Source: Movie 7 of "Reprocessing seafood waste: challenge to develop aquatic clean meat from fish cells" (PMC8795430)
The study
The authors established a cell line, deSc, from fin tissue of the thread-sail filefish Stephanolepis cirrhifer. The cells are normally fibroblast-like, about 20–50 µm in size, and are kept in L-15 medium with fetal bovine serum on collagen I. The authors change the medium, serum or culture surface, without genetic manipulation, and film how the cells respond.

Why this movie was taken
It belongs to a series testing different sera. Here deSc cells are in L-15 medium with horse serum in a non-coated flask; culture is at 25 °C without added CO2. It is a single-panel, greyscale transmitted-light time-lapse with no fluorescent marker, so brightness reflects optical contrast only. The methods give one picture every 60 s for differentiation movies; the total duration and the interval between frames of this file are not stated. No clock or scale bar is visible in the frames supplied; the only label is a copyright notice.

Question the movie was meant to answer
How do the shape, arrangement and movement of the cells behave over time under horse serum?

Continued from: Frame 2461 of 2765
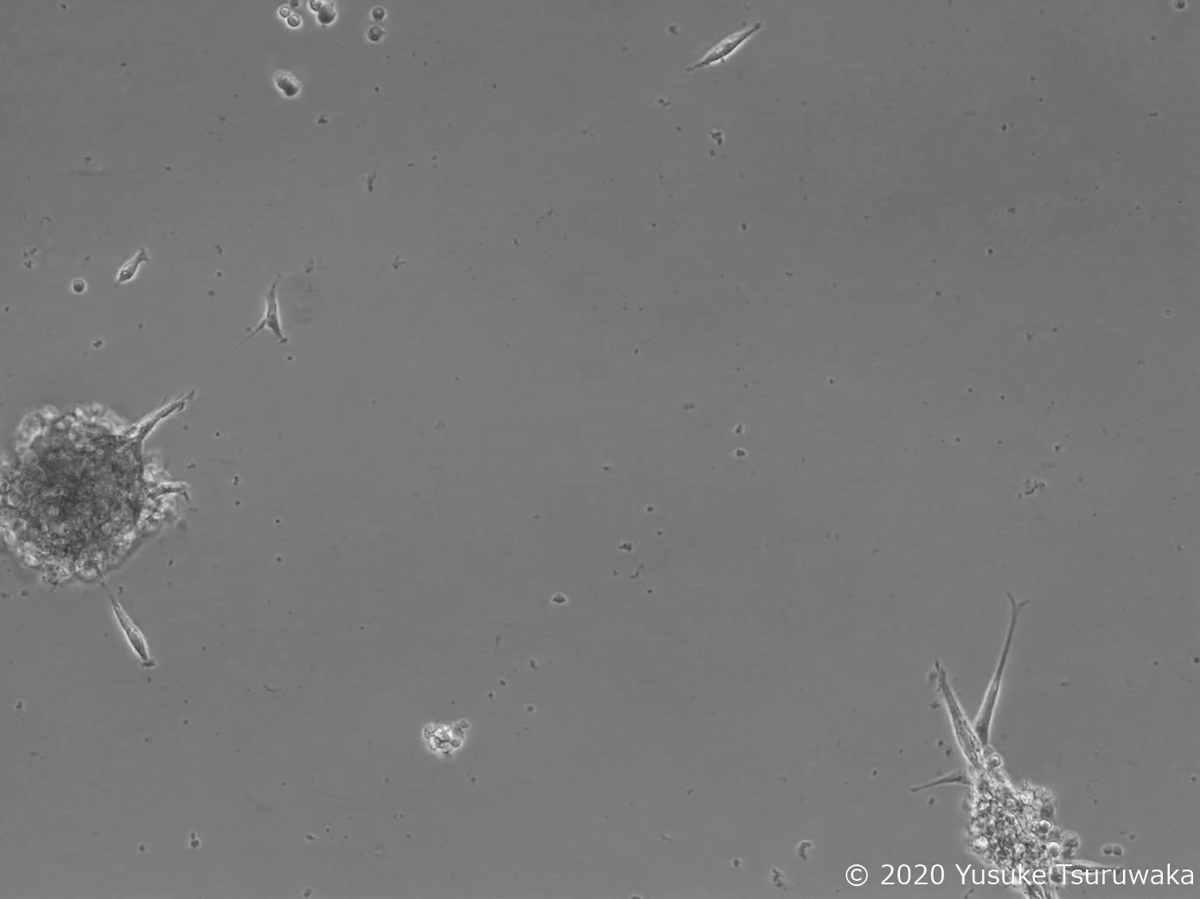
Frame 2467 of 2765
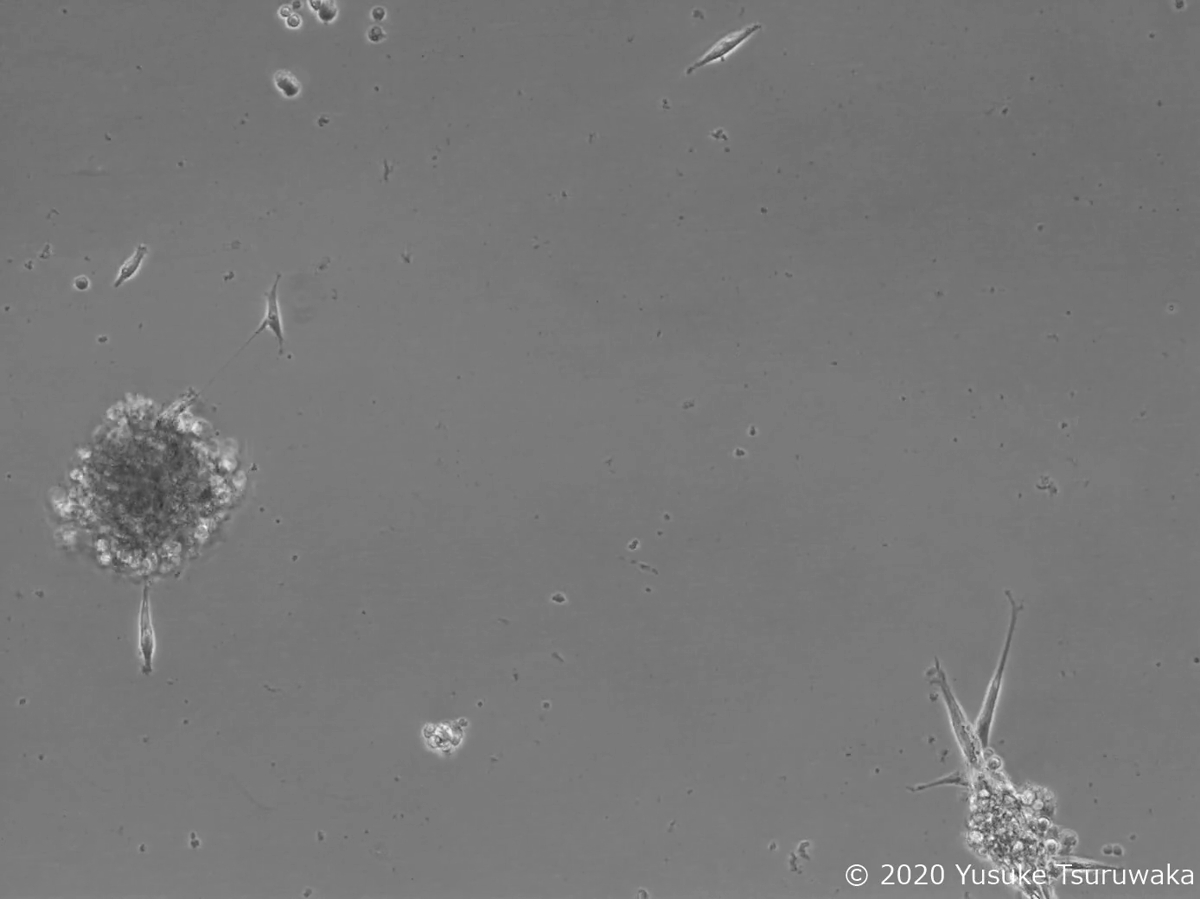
The deSc spheroid has lost an opposing anchor, and its remaining leaders have pulled it rightward almost at once. The jump is over within about three frames and then stops, so this is probably elastic recoil of stored actomyosin tension rather than crawling. The failed attachment was probably on the left side, at or beyond the edge of the field, so the break itself is not seen.

The two leaders show where grip held. The upper-right spindle keeps its tip in place while its exposed length shortens as the body comes up to it, and the lower leader swings upright around its nearly fixed outer end, still joined to the mass. Here both substrate adhesion and cell–cell contact survived, unlike in the recent leader losses. A fine thread from the three-pointed cell above now runs close to the upper leader's tip, perhaps a link under tension.

The short right-hand process is no longer distinct, probably overridden by the body or withdrawn. The lower-right aggregate and small cluster barely change, so the release was local.

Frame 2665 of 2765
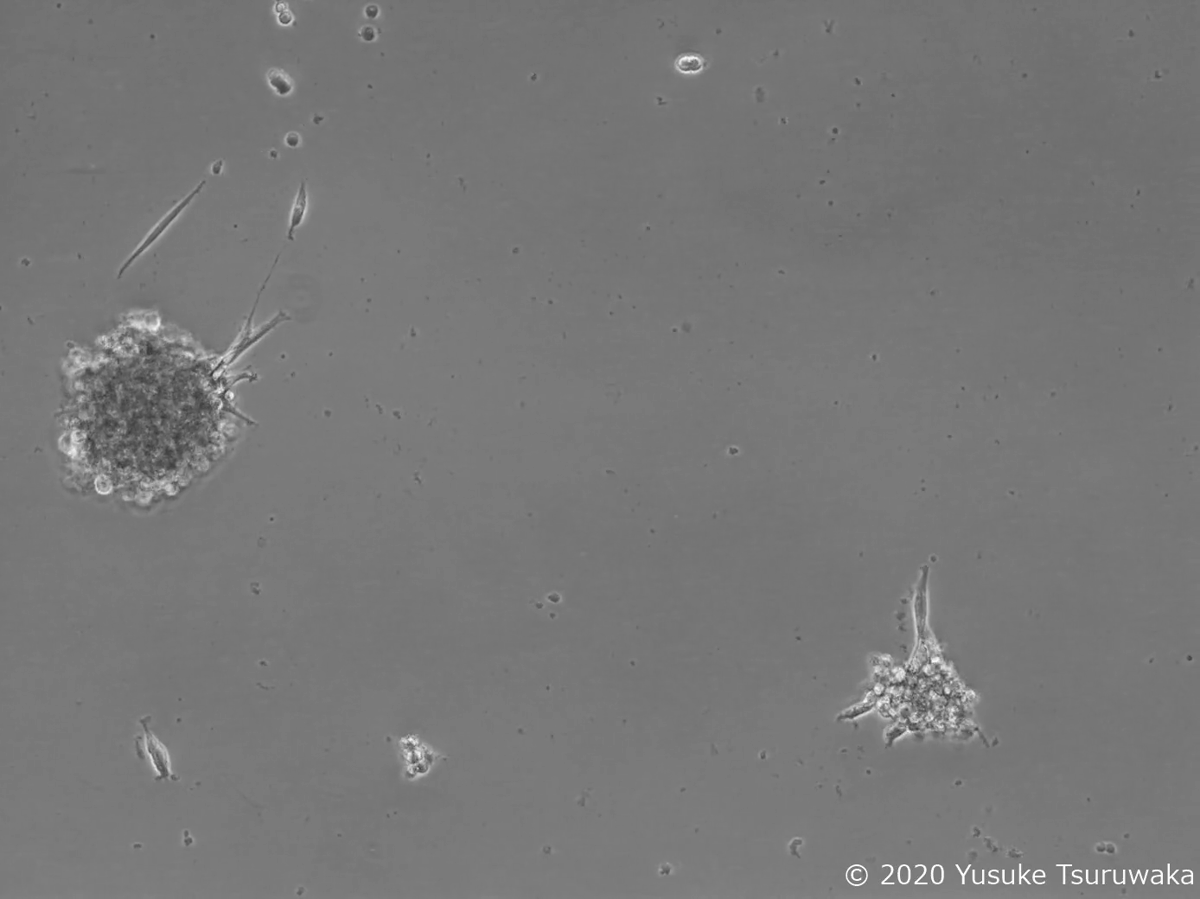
The deSc spheroid repeats its tug-of-war cycle. It first shifts quickly upward, leaving the lower leader on the plastic, so the cell–cell contact that survived the last jump has now failed before the leader's substrate grip. That leader shortens, then respreads as a spindle. The three-pointed cell becomes a spindle and its thread to the spheroid persists, lengthening later, which strengthens the reading of a real tether that may carry load. A new lower leader slowly draws the body partway back; it later disappears, the body edges upward again, and leaders fan out beside the tether.

The lower-right aggregate loses one of its two main arms, then abruptly shortens into view as a compact mass, probably because an anchor beyond the field let go. It soon puts out new lower processes, so recoil leaves edge motility intact.

The long spindle formed from the two joined cells briefly contracts, re-elongates, then quickly shortens into a bright oval with two dark internal regions. Because these regions appear as soon as it shortens, they are more likely the two cells packed together than a dividing cell, and no separated daughters are visible.

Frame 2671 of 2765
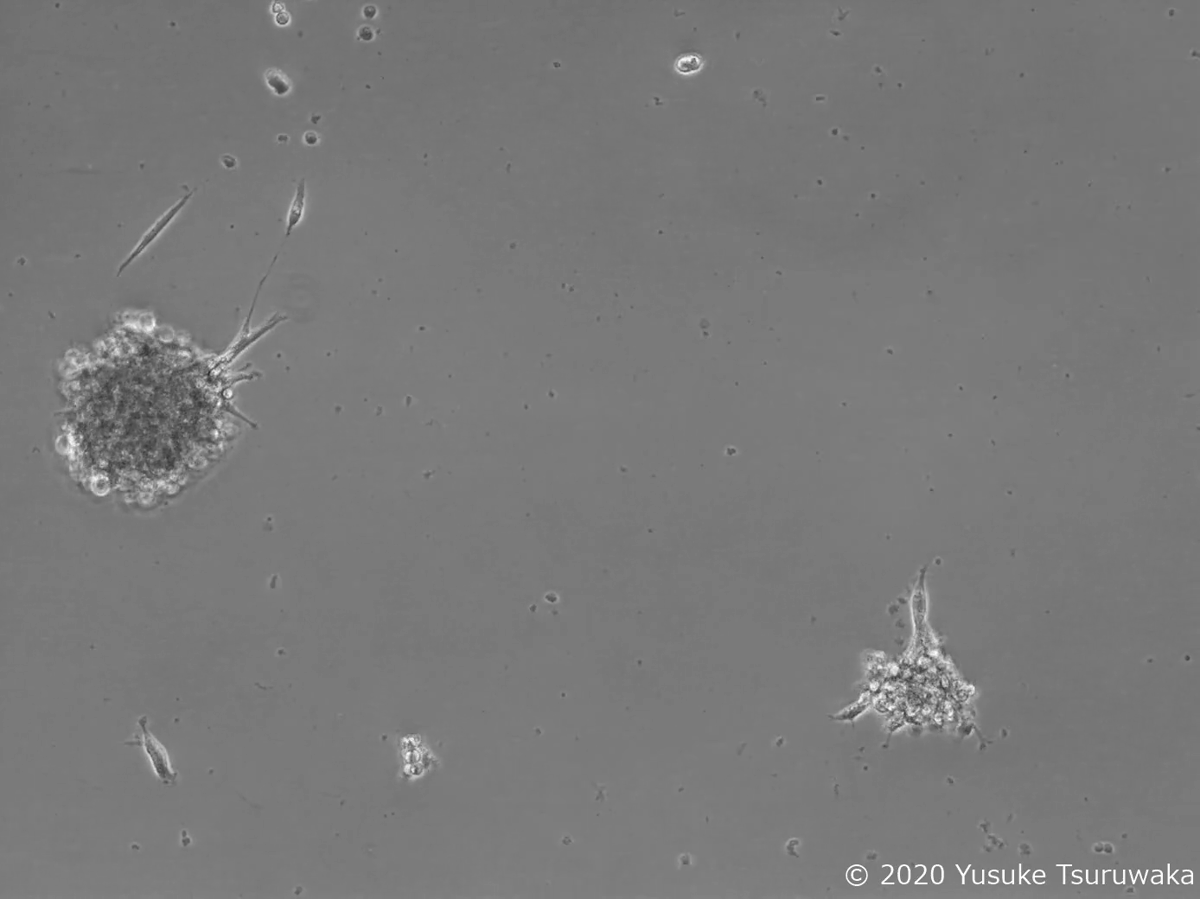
The deSc spheroid is in a short force balance: its leaders and tether still hold, and no anchor visibly fails. The fan of leaders keeps nearly the same reach, and the thread to the upper spindle remains extended, consistent with continued tension. Fine particles and a few small dark bodies above the spheroid shift while the cells stay put, so those bodies are probably loose debris or dead cells, whereas the spindles are held by adhesion.

The lower-right aggregate also keeps its upper anchor. Its left leader reaches slightly farther out and its lower processes become finer, so edge cells are still probing for grip after the recoil, without yet moving the mass.

The bright oval body above stays rounded and becomes slightly more compact, and its two dark internal regions look less distinctly paired. No furrow or separated daughters appear, which fits two joined cells held together in a rounded state better than a division in progress.

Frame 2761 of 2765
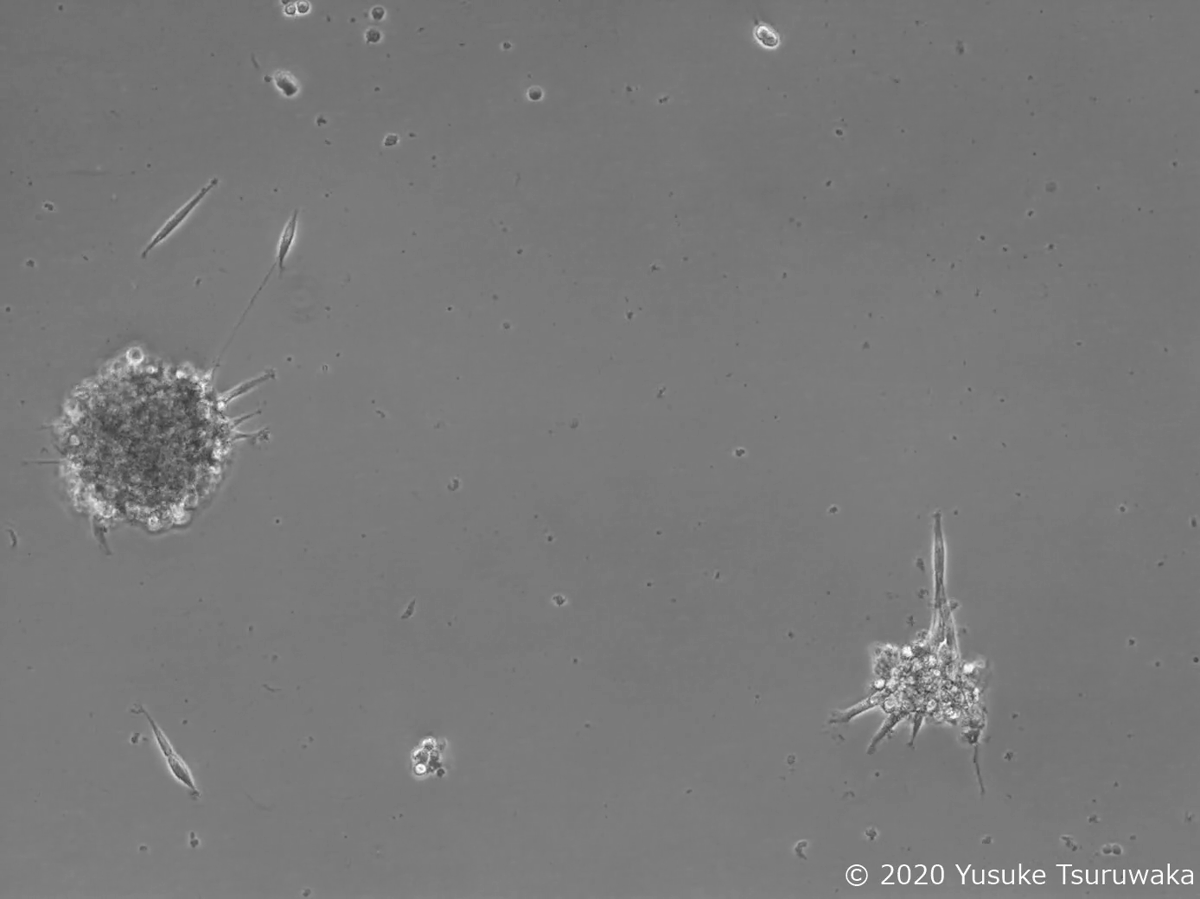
The deSc spheroid is settling into a more balanced grip, because new processes now oppose the fan of leaders on its right. As short ones appear on its left and lower edges, the body edges slowly downward without a jump, and its loose rim draws in to a rounder outline. The thick leader at the base of the tether thins away, leaving a fine thread. The tethered spindle moves down with the spheroid, consistent with the thread carrying load, although it could also be crawling.

The lower-right aggregate strengthens anchors on both sides: its upper leaders lengthen into near-parallel spindles while lower processes grow, so its body barely shifts.

The bright oval body stays rounded but travels about two of its own lengths in some twenty frames, with a short process or attached particle at its front, and then nearly stops, so it is probably weakly attached; no daughters appear. The spindle left below the spheroid elongates instead, so single cells can still polarise here. By the end, horse serum on bare plastic has supported crawling and protrusion, but most of the visible cells sit in contractile aggregates rather than a spread layer.

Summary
DeSc cells behave here as a contractile collective: substrate grip lets them spread and crawl, cell–cell contacts join them, and, probably, actomyosin tension decides which links survive. At frame 1 most cells were round or short spindles, single or in clumps. By frames 79–145 many had polarised and joined end to end, and by frame 403 thick cables with smooth concave edges linked multicellular masses. From frames 403 to 907 the network coarsened: gaps closed, weak anchors failed abruptly and freed masses recoiled. Some balls were stretched flat again while tethered (by frame 739). Between frames 911 and 916 the upper mass snapped into the central node, and by frame 1609 the aggregate was a dense spheroid. The cell-covered share of the field fell from about half at the start to about 6% by frame 1321, partly because cells packed together and partly because masses recoiled out of view. Until frame 2761 the spheroid moved by slow pulling and sudden jumps as leader cells gripped, detached or were left behind. If the stated 60 s interval applies, the movie spans about 46 hours; the file does not confirm this.

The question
The movie answers this clearly for the filmed field, but only partly as a test of serum. Cells first spread into spindles (frames 1–145), then arranged into a cable network (frames 205–739), then collapsed into aggregates (frames 841–1301). Movement shifted from individual spreading and chain building to network recoil, then to stop-and-go migration of spheroids led by edge cells (frames 1506–2761). Lone cells could still form spindles at frame 2761, so the surface remained permissive for adhesion. The authors call the outcome "CoCoon". In their proliferation movie (Movie 1) the same cells instead spread into an aligned, nearly closed layer, and in their spheroid movie (Movie 6) round cells clump without a visible spread network, so the cocoon route is distinct: spread, cable, then collapse. The movie cannot separate horse serum from the missing collagen coating, because both differ from routine culture and no matched control is shown. It also carries no marker of differentiation or cell identity.

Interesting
1. Balling up reversed while a mass stayed tethered (frames 541–739) but persisted after anchors were lost (frames 846–1261). Opposing anchorage may therefore decide between cable and spheroid; a related balance of adhesion and cohesion has been proposed for liver organoids (PMC5340403). I am moderately confident. Cutting cables by laser, inhibiting myosin with blebbistatin, or comparing collagen with bare plastic under each serum would test this.

2. Leader cells failed at either end. Some lost the plastic and apparently recoiled into the spheroid's rim as round cells (frames 1951–1956 and 2256–2261); others were left behind on the plastic (frames 2276–2476), and one of these kept a fine thread to the spheroid through frame 2761. Cell–cell contact and substrate grip may therefore be close in strength, and the thread may carry load. The separations are fairly certain; the thread's role is not. Labelling cadherin and paxillin, with traction-force imaging and thread cutting, would test both.

3. Few lone cells remained, and the spheroid core became darker than the background while its rim stayed loose and rounded. One early round cell became a pair that later spread (frames 266–381), probably a division, but a later apparent pair formed when a second cell crawled in and joined (frames 1871–1941). Growth, death and sorting inside the aggregates cannot be told apart; my confidence in any one explanation is low. Nuclear and viability dyes, EdU and optical sectioning would show whether the core is living, packed or differentiating.

